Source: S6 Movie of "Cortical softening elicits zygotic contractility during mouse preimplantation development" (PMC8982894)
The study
The authors study contractility of the cell cortex in early mouse embryos and change cell size, by fusing or fragmenting cells, to test whether size matters for it.

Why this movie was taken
It belongs to the fragmentation experiment on isolated 16-cell stage mouse blastomeres. Cells were treated with Cytochalasin D (actin inhibitor) for 20 min and aspirated into a narrow pipette. Left, "Control": a manipulated cell that did not fragment. Middle, "Fragmented Cell": the piece that kept the nucleus. Right, "Fragment": the piece without a nucleus. Top row: mTmG signal (membrane-targeted tdTomato, grey), spinning-disc confocal. Bottom row: the segmented outline of the same cell, coloured by local curvature, obtained by fitting circles to 10 µm strips of the surface; no colour key is shown in the frames. The printed clock runs from 0 to 600 s over 121 frames, so about 5 s apart. Scale bar 10 µm.

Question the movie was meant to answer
How does the cell surface shape behave over time in each of the three conditions, and do cell size or the presence of a nucleus make a difference?

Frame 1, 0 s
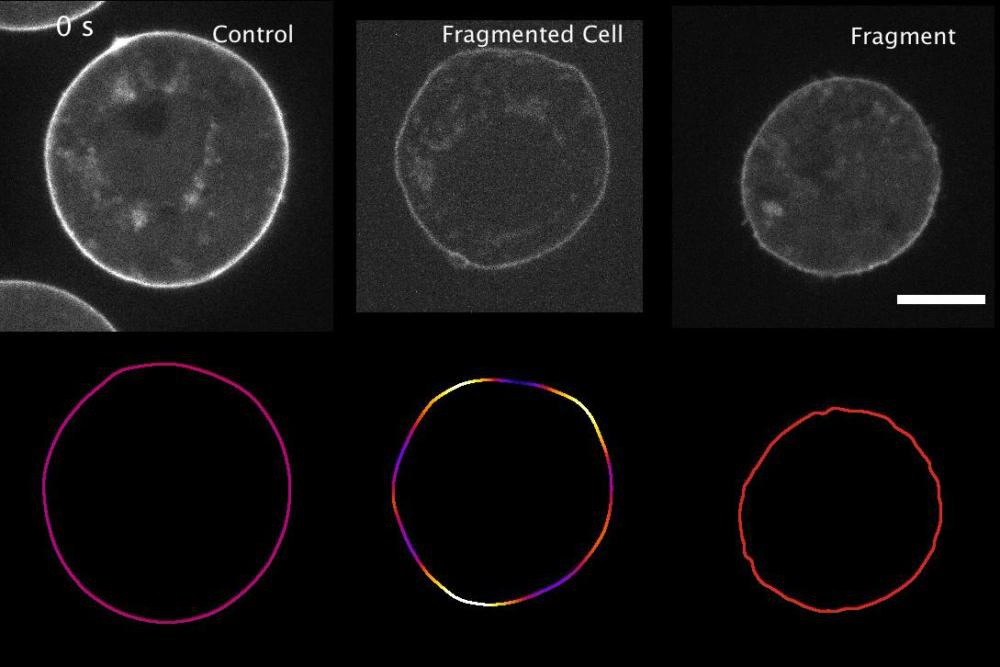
These are isolated 16-cell-stage mouse blastomeres, or pieces of them, each bounded by a plasma membrane over a thin actomyosin cortex. Myosin II pulling on actin generates tension that rounds the cell against cytoplasmic pressure. In other work on early mouse blastomeres, this contractility can be pulsed, with deformations travelling around the surface about every one to two minutes. Cytochalasin D weakened the cortex so that aspiration could split cells; the experiment now asks whether pulsing survives a loss of volume or of the nucleus, with the unfragmented cell controlling for drug and pipette.

The membrane tdTomato is continuous around all three, so the two pieces have resealed after the split, and all three are rounded, so each holds some tension. The control is about 27 µm across, the nucleated piece about 24 µm and the enucleated fragment about 22 µm, which for spheres would mean roughly two thirds and one half of the control's volume. Internal membranes surround a large clear zone, probably the nucleus, in the first two; the fragment lacks one that obvious. The nucleated piece already alternates between flatter and more bulged stretches, perhaps local differences in cortical tension. The control is smooth apart from one small peak, and the fragment is round but finely rough, possibly with short protrusions or excess membrane. Its curvature map, like the control's, is uniform. One time point cannot tell a moving wave from a fixed shape.

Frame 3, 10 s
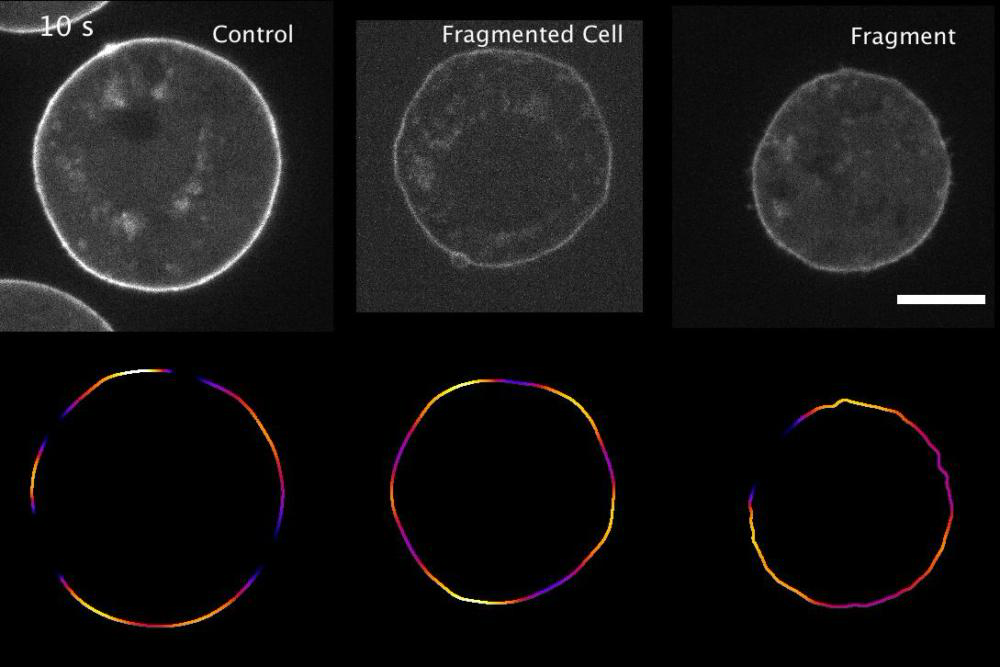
The nucleated piece is probably redistributing cortical tension: its upper shoulder loses some curvature over 10 s while the opposite, lower part of the same flank bulges into a blunter corner. Local contraction there would flatten one stretch and let cytoplasmic pressure push out another. That fits a pulsing cortex, but 10 s is a small part of a one-to-two-minute cycle, and the other bulges stay in place, so a travelling wave is not yet shown.

The control and fragment move by about a micrometre, their internal membranes moving along, which is mostly drift rather than contraction. Both maps now vary around the surface although the membrane outlines have barely changed, so the uniform maps at 0 s were probably missing values, not evidence of even curvature. The map gaps mark the flattest stretches, since the membrane there is unbroken. The control flattens slightly beside its small peak, and the fragment is flat on one flank, keeping its fine protrusions.

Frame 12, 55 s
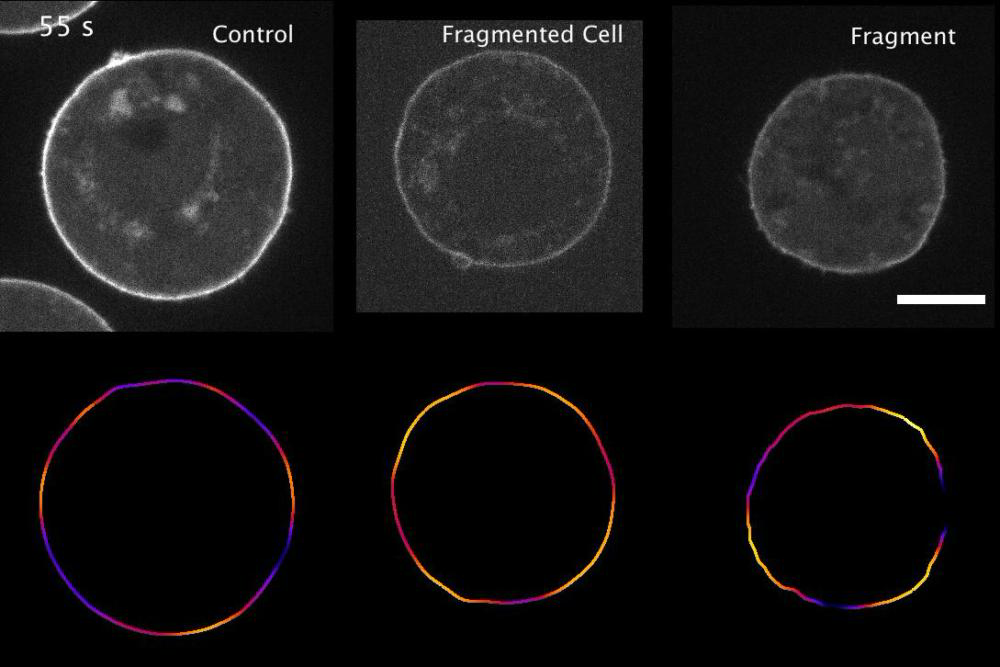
The cortex of both pieces is changing shape within tens of seconds, as expected if local contractions rise and relax. In the nucleated piece, the corner on one flank sharpens until about 25–30 s while the membrane on either side flattens; by 55 s it has subsided and curvature is much more even. This rise and fall supports the contractile reading of the earlier note, and the corner relaxes roughly in place.

The enucleated fragment also remodels: its flattened upper flank rounds up while the opposite flank flattens between blunt shoulders, giving it a squarer outline. Contraction has probably weakened on one side and strengthened on the other, so this deformation does not need a nucleus. A wave passing between them is not clear.

The control changes more subtly, its far shoulder flattening late as the top regains some curvature; its persistent small peak makes curvature there unreliable. No repeat cycle is visible yet.

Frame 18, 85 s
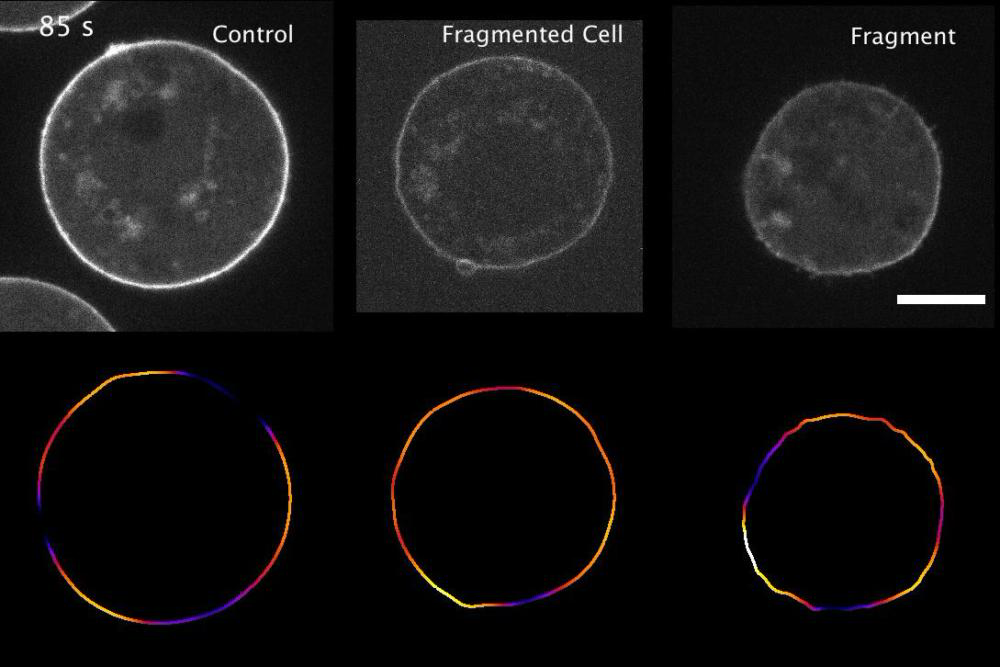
The enucleated fragment reverses its deformation, as expected if contraction shifts from one side of the cortex to the other. The flank that was flat at 55 s regains curvature, while the opposite upper flank, which had rounded up, flattens again from about 70 s. Just below it the surface bulges into a tight corner, probably pushed out by cytoplasmic pressure. If this is the same flank that was flattened earlier, it is the first hint of a cycle lasting roughly a minute, without a nucleus. Internal membranes gather near the corner, by cytoplasmic flow or by rotating into focus.

The control now deforms clearly too: its far shoulder flattens steadily to a nearly straight stretch by 75–85 s, and the near flank flattens later. These look like separate local contractions; no wave can be traced between them.

The nucleated piece stays evenly rounded, perhaps between pulses. Its one sharpening corner is unreliable because a small bleb or attached vesicle sits there.

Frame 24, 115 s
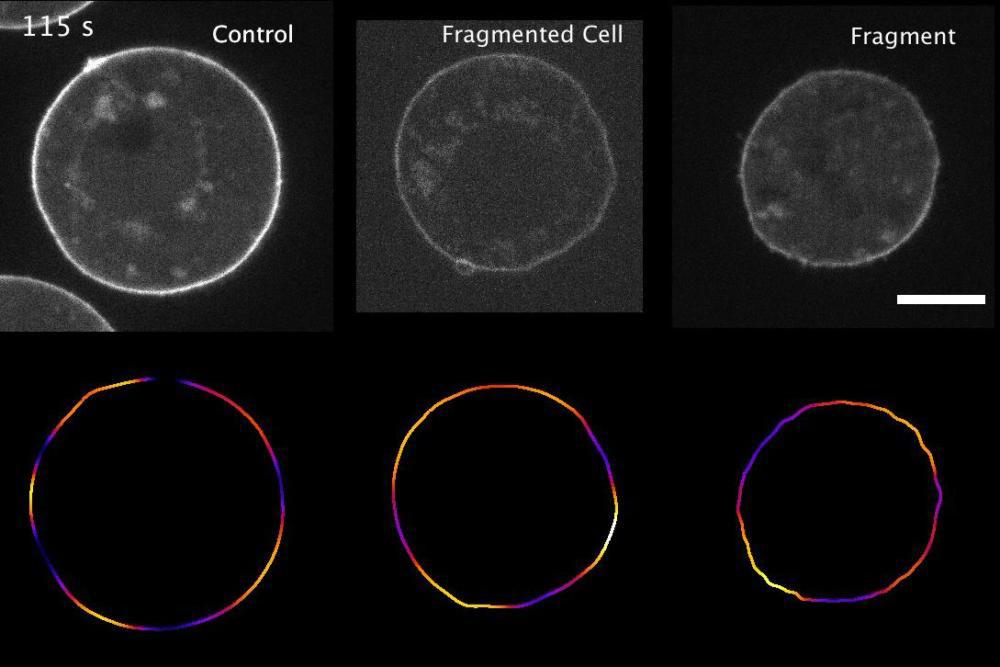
The control now moves a contraction. The flattened arc that sat on the far shoulder until about 85 s slides to the top by 105–110 s, roughly 8 µm in 25 s, and the shoulder it leaves regains curvature. The small peak and internal membranes turn about 6° in the same sense, some 1.5 µm, so rolling of the cell explains only part of it; the peak also exaggerates flatness at the top, so this is probable rather than certain travel. The far flank starts to flatten separately by 115 s, and on the near side a bulge replaces flat membrane as the flattening shifts lower.

The nucleated piece starts a second deformation, which supports the earlier guess that it was between pulses. From about 95–100 s one flank pushes out, sharpening into a corner by 110–115 s as the stretches above and below it flatten, well away from the attached vesicle. If this is the flank that bulged at 25–30 s, the interval is roughly 80–90 s, within the range known for mouse blastomeres. Neighbouring contraction probably drives cytoplasm into the weaker stretch.

The enucleated fragment's tight corner relaxes by 100–105 s, and its neighbouring flat flank, flattest near 95–100 s, partly recovers. Its cortex therefore still relaxes without a nucleus; rough protrusions make the smaller new corner uncertain.

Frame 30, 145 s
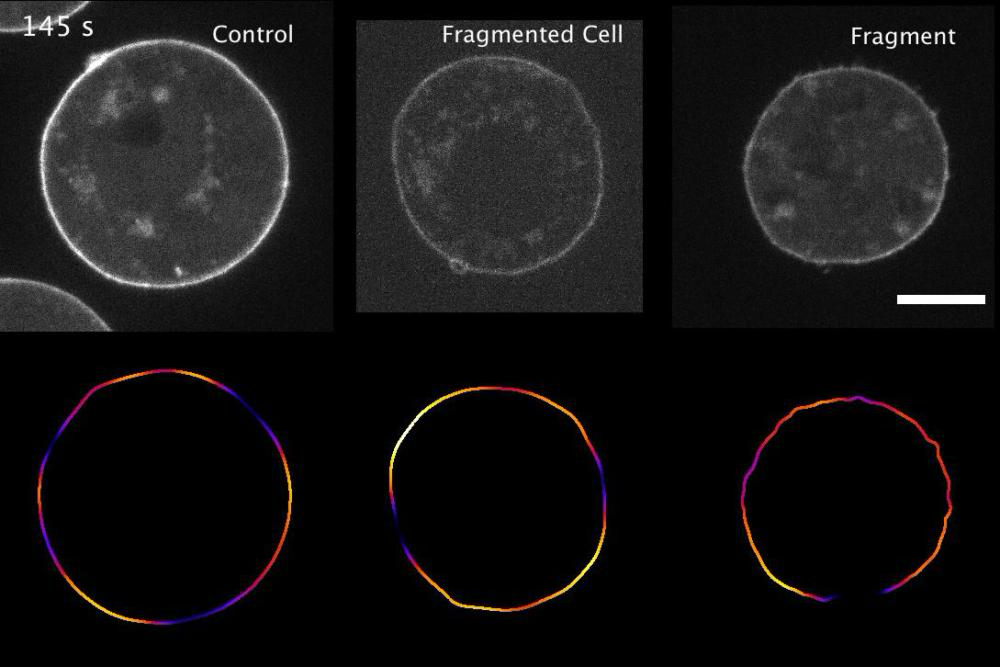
The nucleated piece shows a slow travelling deformation. The flat stretch above its bulge shifts down the flank by about 3 µm in 30 s, and the corner ahead of it moves down some 4–5 µm and softens. The attached vesicle and internal membranes hardly shift, so whole-cell rotation is unlikely. From about 120 s the opposite lower flank flattens, and from 130 s the membrane above it bulges into a tight corner; contraction has probably pushed cytoplasm across the cell.

The control flattens its far shoulder again at 140–145 s, about a minute after the first time though less deeply. The flattening comes from the far flank: the arc centred there at 120–130 s climbs about 8 µm to the shoulder by 145 s, in the same sense as the shift toward the top at 85–110 s, while internal membranes do not turn that way. This favours a contraction passing round the cortex again rather than a fixed spot contracting twice.

In the enucleated fragment, the corner doubted earlier sharpens at 120–125 s and then relaxes, which makes it more credible. Its upper flank rounds up again, leaving the base flattest, so the cortex keeps remodelling without a nucleus.

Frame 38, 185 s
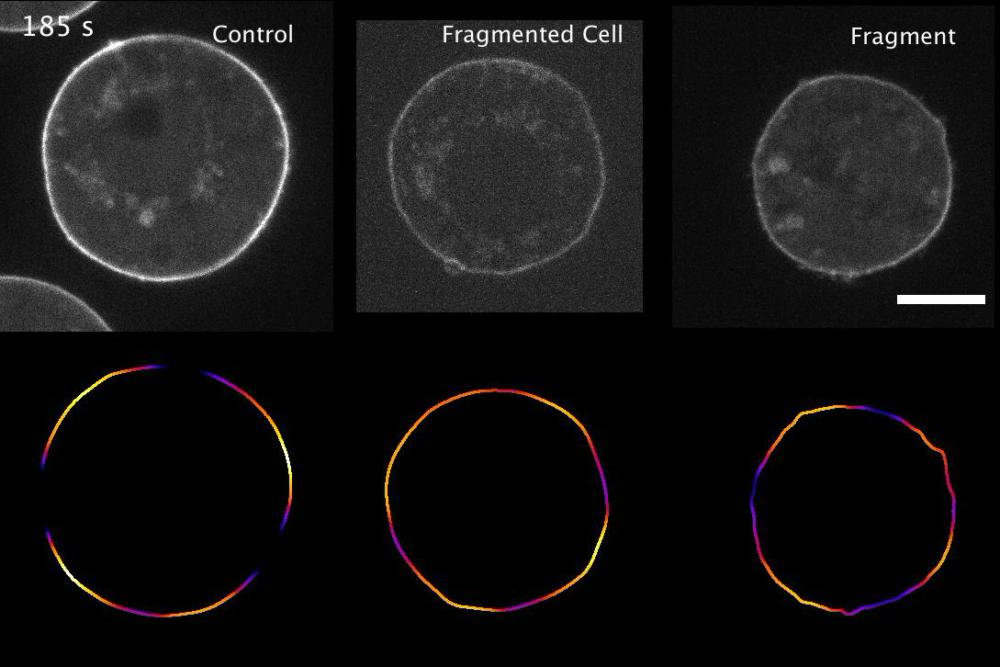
The control now gives good evidence of travelling contraction. The flattest stretch of its far shoulder moves up to the top, while flattening at the base climbs the lower far flank; each shifts roughly 8–10 µm in 40 s, in the same rotational sense. The small peak and internal membranes do not turn that way, which argues against whole-cell rotation. Between the flattened arcs, the far and lower near flanks bulge sharply, probably because pressurised cytoplasm pushes out the less contracted cortex.

The nucleated piece mostly relaxes: its tight upper corner softens over about 40 s and the stretch below regains curvature, leaving mild flattening on the opposite flank. It is probably between pulses again.

The enucleated fragment keeps remodelling. A lower corner sharpens at 150–160 s and relaxes, while its top and then its near flank flatten, leaving a new upper bulge between them. Shifting internal membranes suggest it may also be rolling, so a travelling wave is not established there.

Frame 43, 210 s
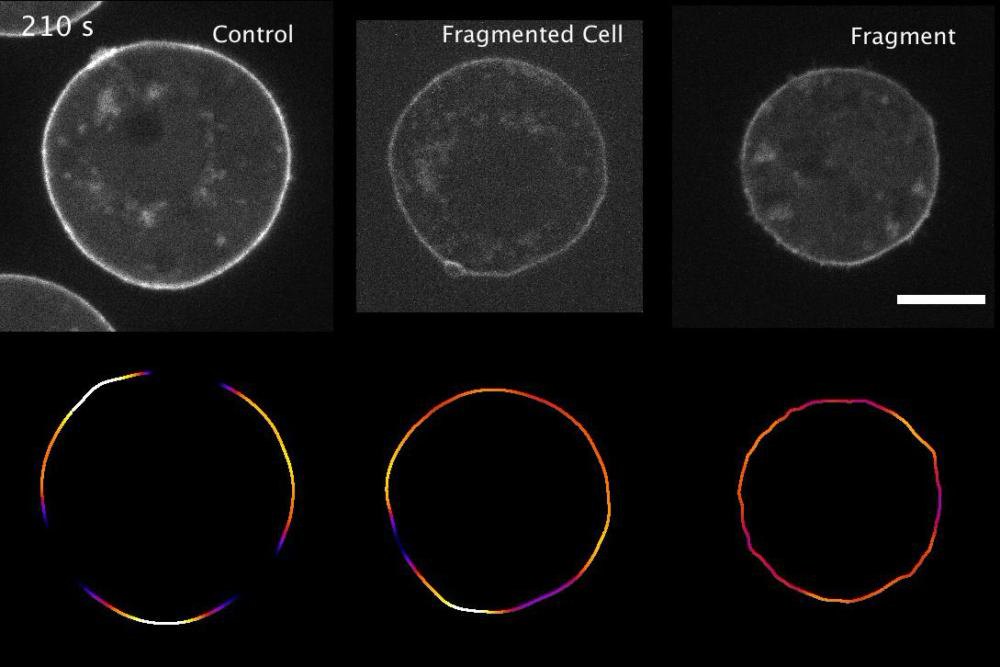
The control's contraction keeps travelling. The flattened arc on its near flank slides about 5–7 µm down to the lower near side in 25 s, erasing the bulge that was there, while the base, flattened at 185 s, bulges sharply by 205–210 s. This is the rotational sense noted before, and the internal membranes turn with it by only about 1 µm. The top flattening broadens in place, though, and the lower far arc slips slightly back, so the arcs are not one rigidly rotating pattern.

The nucleated piece leaves its quiet phase. The far flank relaxes, while from about 200–205 s the near flank flattens below a growing bulge. The same near-flank stretch began to flatten at about 120–125 s and was flattest near 145 s, so it contracts again after roughly 80 s. This is the flank opposite the one that bulged at 30 and 110–115 s, so a second part of the cortex now shows a repeat.

The enucleated fragment relaxes: its flat stretches regain curvature, leaving a nearly even outline by 210 s. Its top flattening shifts a few micrometres as it fades, without obvious in-plane rolling, a weak hint of travel without a nucleus.

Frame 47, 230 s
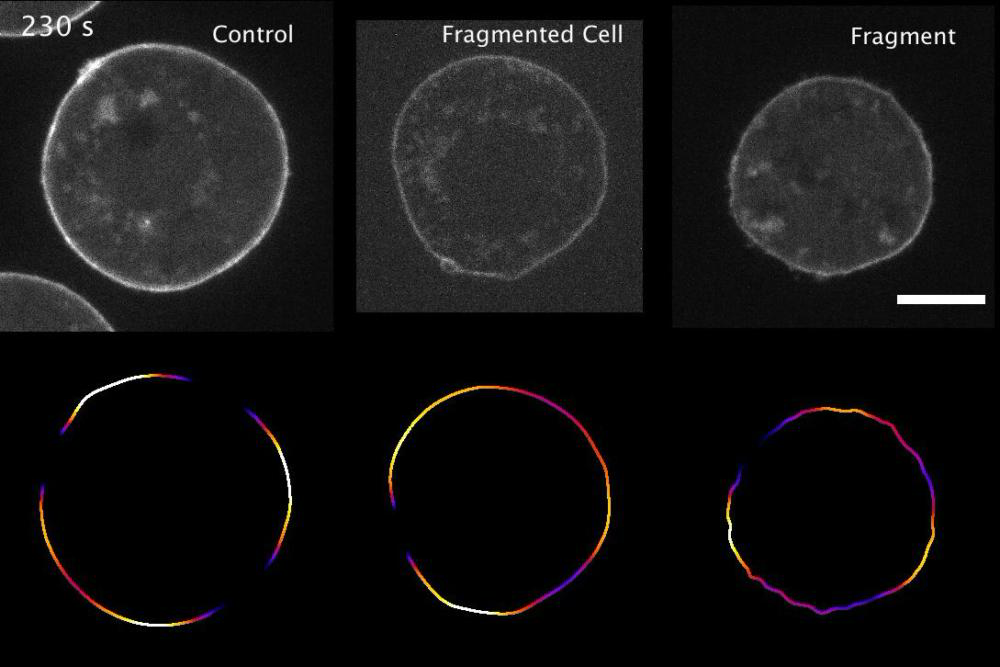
The enucleated fragment starts a new round of deformation after its quiet phase, good evidence that a cortex without a nucleus can relax and contract again. From 215 s its upper near flank flattens steadily until 230 s, while the near flank just below bulges into a tightening corner that slides about 3 µm down the flank. The internal membrane patches keep their places, so this small shift is not in-plane rolling. The opposite lower flank bulges by 220–225 s and then softens, and the base flattens and partly recovers. Fine protrusions roughen the outline, but these broad changes persist.

The control's lower near flank regains curvature within about 10 s, probably as contraction relaxes, while a new flat stretch appears higher up, beside the small peak. Its top flattening shifts about 4 µm back toward the far shoulder and the lower far arc edges toward the base, so the earlier rotational sense is not sustained. The far flank bulges more sharply between them.

The nucleated piece strengthens the contraction already under way: its near flank flattens further, roughly in place, and the bulge above it sharpens, without clear travel.

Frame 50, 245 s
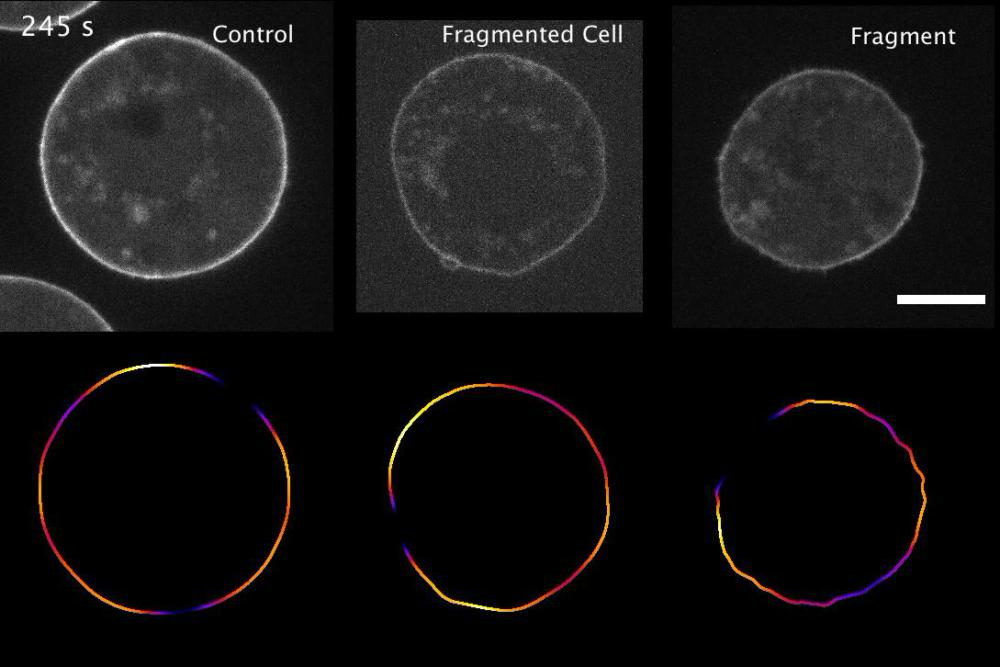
The control reverses. Its lower far flattening slides onto the base, about 7–8 µm in 15 s, replacing the sharp bulge there, and the bulge at the near shoulder and the near-flank flattening shift about 4 µm in the same sense, opposite to the earlier one. The whole cell also turns that way: the small peak and internal membranes swing about 10°, carrying the surface some 2–2.5 µm. That is enough to explain the small shift of the top flattening, but not the longer slide onto the base, so a contraction probably moves through the cortex on top of a rolling cell. The far bulge softens as the flat arcs narrow, probably evening out the pressure-driven bulging. The small peak flattens as it nears the top, and some internal membranes change focus, so slight tilting is also possible.

The nucleated piece holds its near-flank contraction in place, while its lower far flank regains some curvature.

The enucleated fragment keeps contracting: its upper near flank flattens further while the corner below softens. Its lower far bulge fades as the far flank above rounds up, possibly a travelling change, though protrusions roughen that stretch.

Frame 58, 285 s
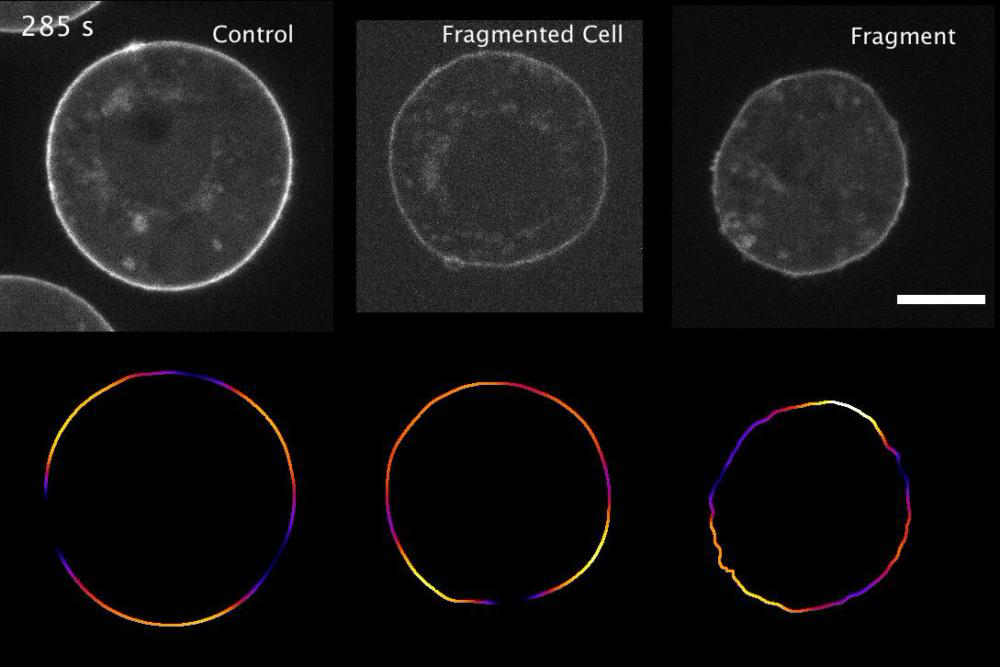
The control passes through a quiet phase and then contracts again: curvature is nearly even by 260 s, and by 280–285 s the top, near flank and lower far flank have flattened, with rounder membrane between them. This supports repeated tension and relaxation. The cell goes on turning until about 260 s, another 10° or so, then turns partly back, and the small peak reappears nearer the top because the surface has rolled. From 270 s the top arc shifts about 2 µm, some of it with this back-turn, the near-flank arc stays put and the far arc shifts about 3 µm the other way, so neither one circulating wave nor rolling alone fits.

The nucleated piece relaxes its near flank as its base, a blunt corner at 245 s, flattens and the lower far flank bulges. Contraction may have spread there, but the attached vesicle obscures the intervening stretch.

The enucleated fragment flattens its base at 260–270 s, then recovers it by 280 s. Its upper far side then bulges sharply between two flattening flanks, probably pushed out by cytoplasmic pressure. Its contraction and relaxation thus continue without a nucleus.

